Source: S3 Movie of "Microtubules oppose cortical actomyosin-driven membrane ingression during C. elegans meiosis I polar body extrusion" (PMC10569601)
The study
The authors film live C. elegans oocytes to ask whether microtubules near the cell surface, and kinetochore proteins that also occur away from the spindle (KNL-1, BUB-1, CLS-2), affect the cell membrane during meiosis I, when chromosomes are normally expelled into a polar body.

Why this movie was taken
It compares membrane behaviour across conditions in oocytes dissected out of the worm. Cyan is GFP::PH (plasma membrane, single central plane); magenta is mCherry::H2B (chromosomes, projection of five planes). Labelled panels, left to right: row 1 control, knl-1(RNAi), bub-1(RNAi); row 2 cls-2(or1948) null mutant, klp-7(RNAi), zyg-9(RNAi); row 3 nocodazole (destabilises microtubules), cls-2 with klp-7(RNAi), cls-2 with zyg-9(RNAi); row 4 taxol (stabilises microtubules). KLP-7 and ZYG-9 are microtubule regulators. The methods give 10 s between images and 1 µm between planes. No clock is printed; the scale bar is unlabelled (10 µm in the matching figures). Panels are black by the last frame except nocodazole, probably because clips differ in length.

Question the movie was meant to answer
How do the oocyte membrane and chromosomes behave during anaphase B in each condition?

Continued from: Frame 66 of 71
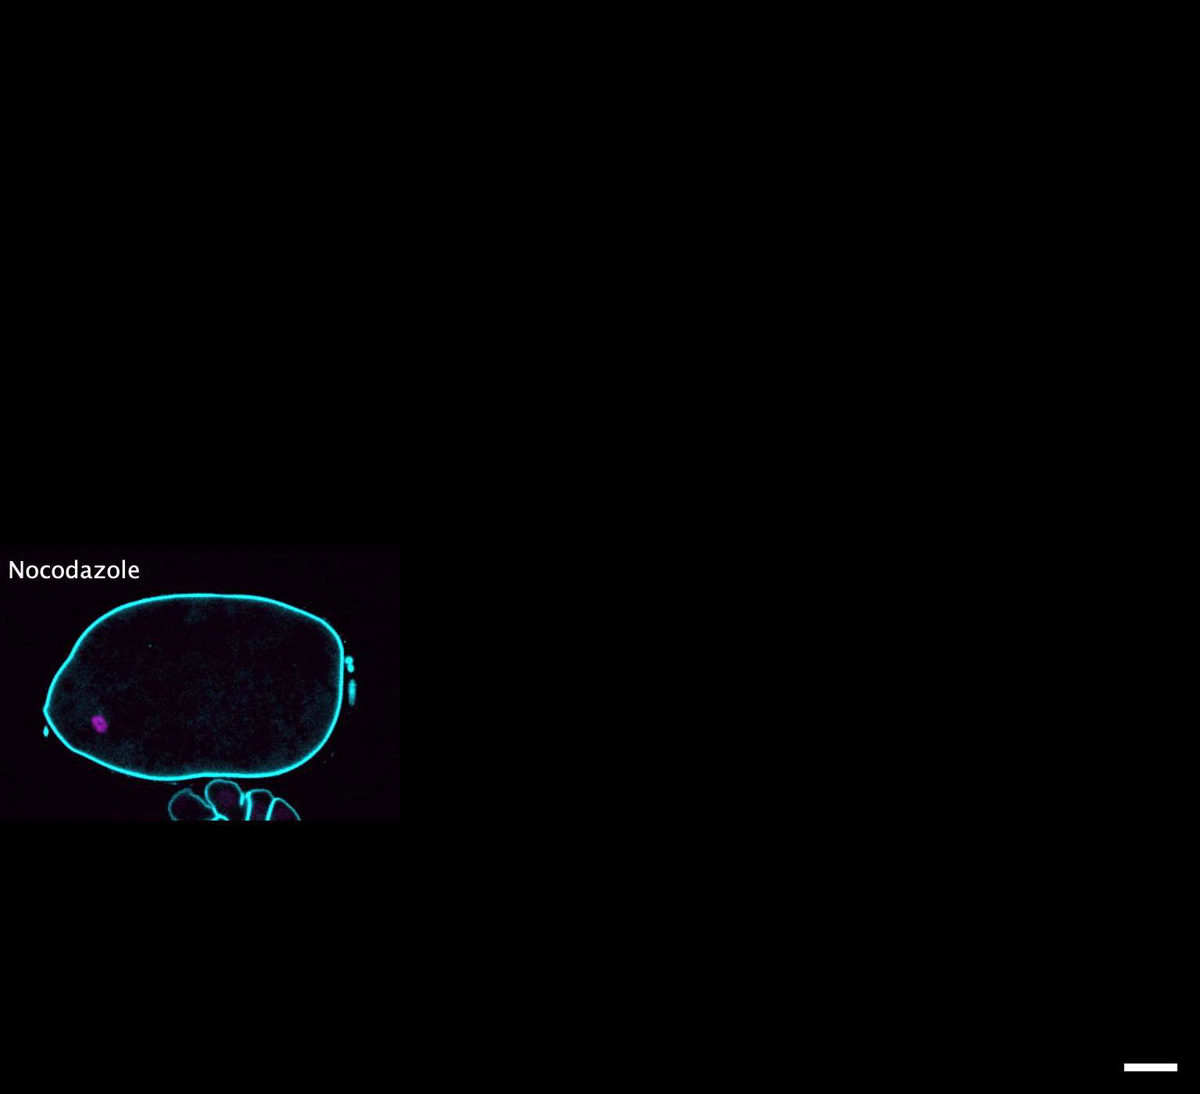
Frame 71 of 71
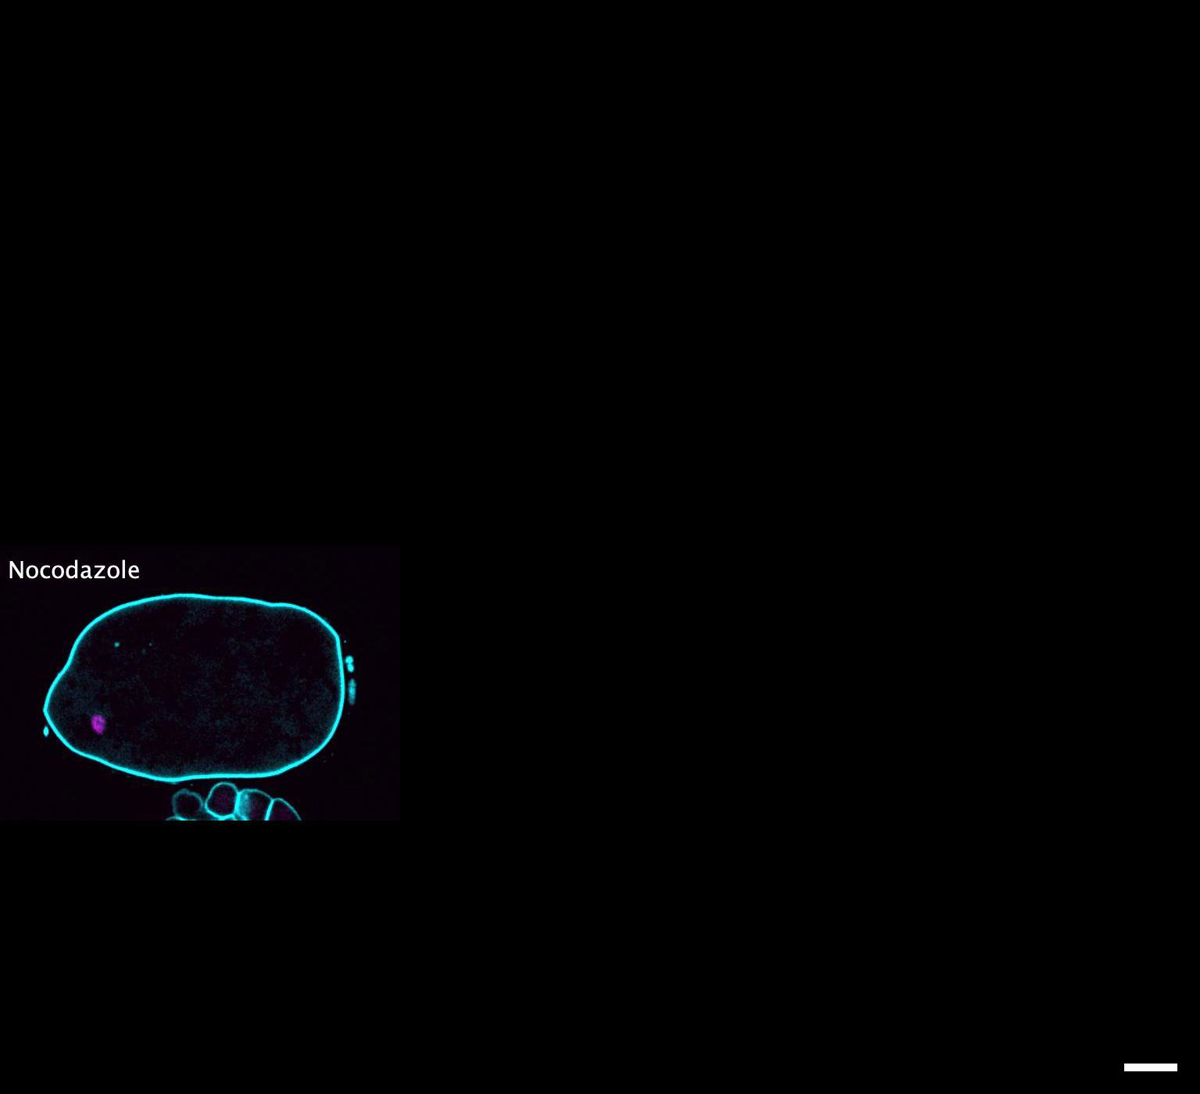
The nocodazole oocyte ends with its chromatin still inside, but its cortex is not completely quiet. Over the last 30 s or so, shallow undulations appear along both sides, with a slight corner toward the far end, and they persist from image to image. Weak actomyosin tension is therefore probably returning at scattered sites. This could be residual contractility or the start of a later, meiosis II-like wave; the clip stops too early to tell, and a slow shape adjustment is also possible. The dent I dismissed may have been the first sign of this activity.

The chromatin remains one compact body at almost the same place near the tapered end, and no ripple approaches it. This supports the main reading for this oocyte: without a functional spindle the cortex can still furrow, even deeply, but within the recorded period it does not expel chromosomes.

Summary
In meiosis I, a *C. elegans* oocyte normally furrows shallowly over its cortex while a ring beside the spindle encloses one chromosome set as a polar body. Microtubules and CLS-2 probably set how far the cortex yields to actomyosin. At 10 s per frame, furrowing was widespread by about 90 s. The control pushed its outer set outside the membrane by about 120 s and kept it there as the cortex relaxed, by 290 s. Taxol's chromosomes also parted, the outer set in a membrane bud drawn into a deep ingression, in a fairly smooth cortex. cls-2, bub-1, knl-1 and nocodazole oocytes furrowed deeply at many sites. Both zyg-9 conditions stayed shallow, and cls-2;klp-7 lost its end folds. Most furrows then released: cls-2 and klp-7 by about 280 s, bub-1 nearly by 350 s, taxol by 370 s, and nocodazole mostly by 560 s, with weak undulations near 700 s. knl-1 still furrowed when its clip ended at about 640 s. No treated oocyte showed a completed extrusion. Clip start stages may differ, so times are not directly comparable.

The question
Largely answered for these oocytes. Furrows are deep and widespread in cls-2, bub-1, knl-1 and nocodazole, focused in klp-7 and taxol, and shallow in both zyg-9 conditions; cls-2;klp-7 has transient end folds (frames 10–32). Chromosomes separate into two sets in control, knl-1, klp-7 and taxol. Only the control's outer set ends outside the membrane (frames 13–30), probably as a polar body whose own membrane is not resolved. klp-7 keeps both sets inside (frame 29). knl-1 also does, but membrane signal persists over its outer set (frames 45–65), so an internalised polar body is possible. Taxol keeps one set inside (frame 38); the other set's signal is lost after frame 26. In the others, chromosomes stay as one mass or loosen without clear segregation, and remain inside; for bub-1 this is clear at frame 36. One oocyte per condition, unknown staging and a single membrane plane prevent comparison of frequency, timing or closure. A different bub-1 oocyte in the companion microtubule movie does segregate its chromosomes.

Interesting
1. In nocodazole, a deep furrow formed beside the chromosomes before global furrowing (frames 5–19). Chromatin might direct local contraction without a spindle, for example through Ran-GTP. Other work is divided: RAN-1 knockdown is reported not to block extrusion (discussed in PMC7571700), whereas Ran-GEF depletion often leaves only one polar body (PMC11222656). Confidence is moderate to low, because residual microtubules are possible. Test: image tubulin and active-RhoA reporters with displaced chromatin.

2. Adding klp-7 or zyg-9 depletion to cls-2 gave oocytes with less persistent or shallower furrows than cls-2 alone (frames 10–32). In the companion movie, cortical microtubules look sparse in cls-2 and knl-1 and absent in nocodazole, but abundant in klp-7, zyg-9, taxol and both double depletions. ZYG-9 knockdown is also known to raise cortical microtubules (PMC7328010). Cortical microtubules might therefore restore stiffness. Confidence is moderate at best, with different single oocytes in each movie. Test: stage oocytes by anaphase onset, then measure cortical tubulin, myosin and furrow depth together.

3. In knl-1, the outer set was cupped by membrane, buried as a neighbouring lobe crossed the furrow, and stayed compact with membrane signal over it while the inner set loosened (frames 26–65). Furrow remnants may have wrapped it inside the oocyte, or they may simply be folds cut by the imaging plane. Confidence is low. Test: fast membrane z-stacks with an extracellular dye, repeated while blocking dynamin.

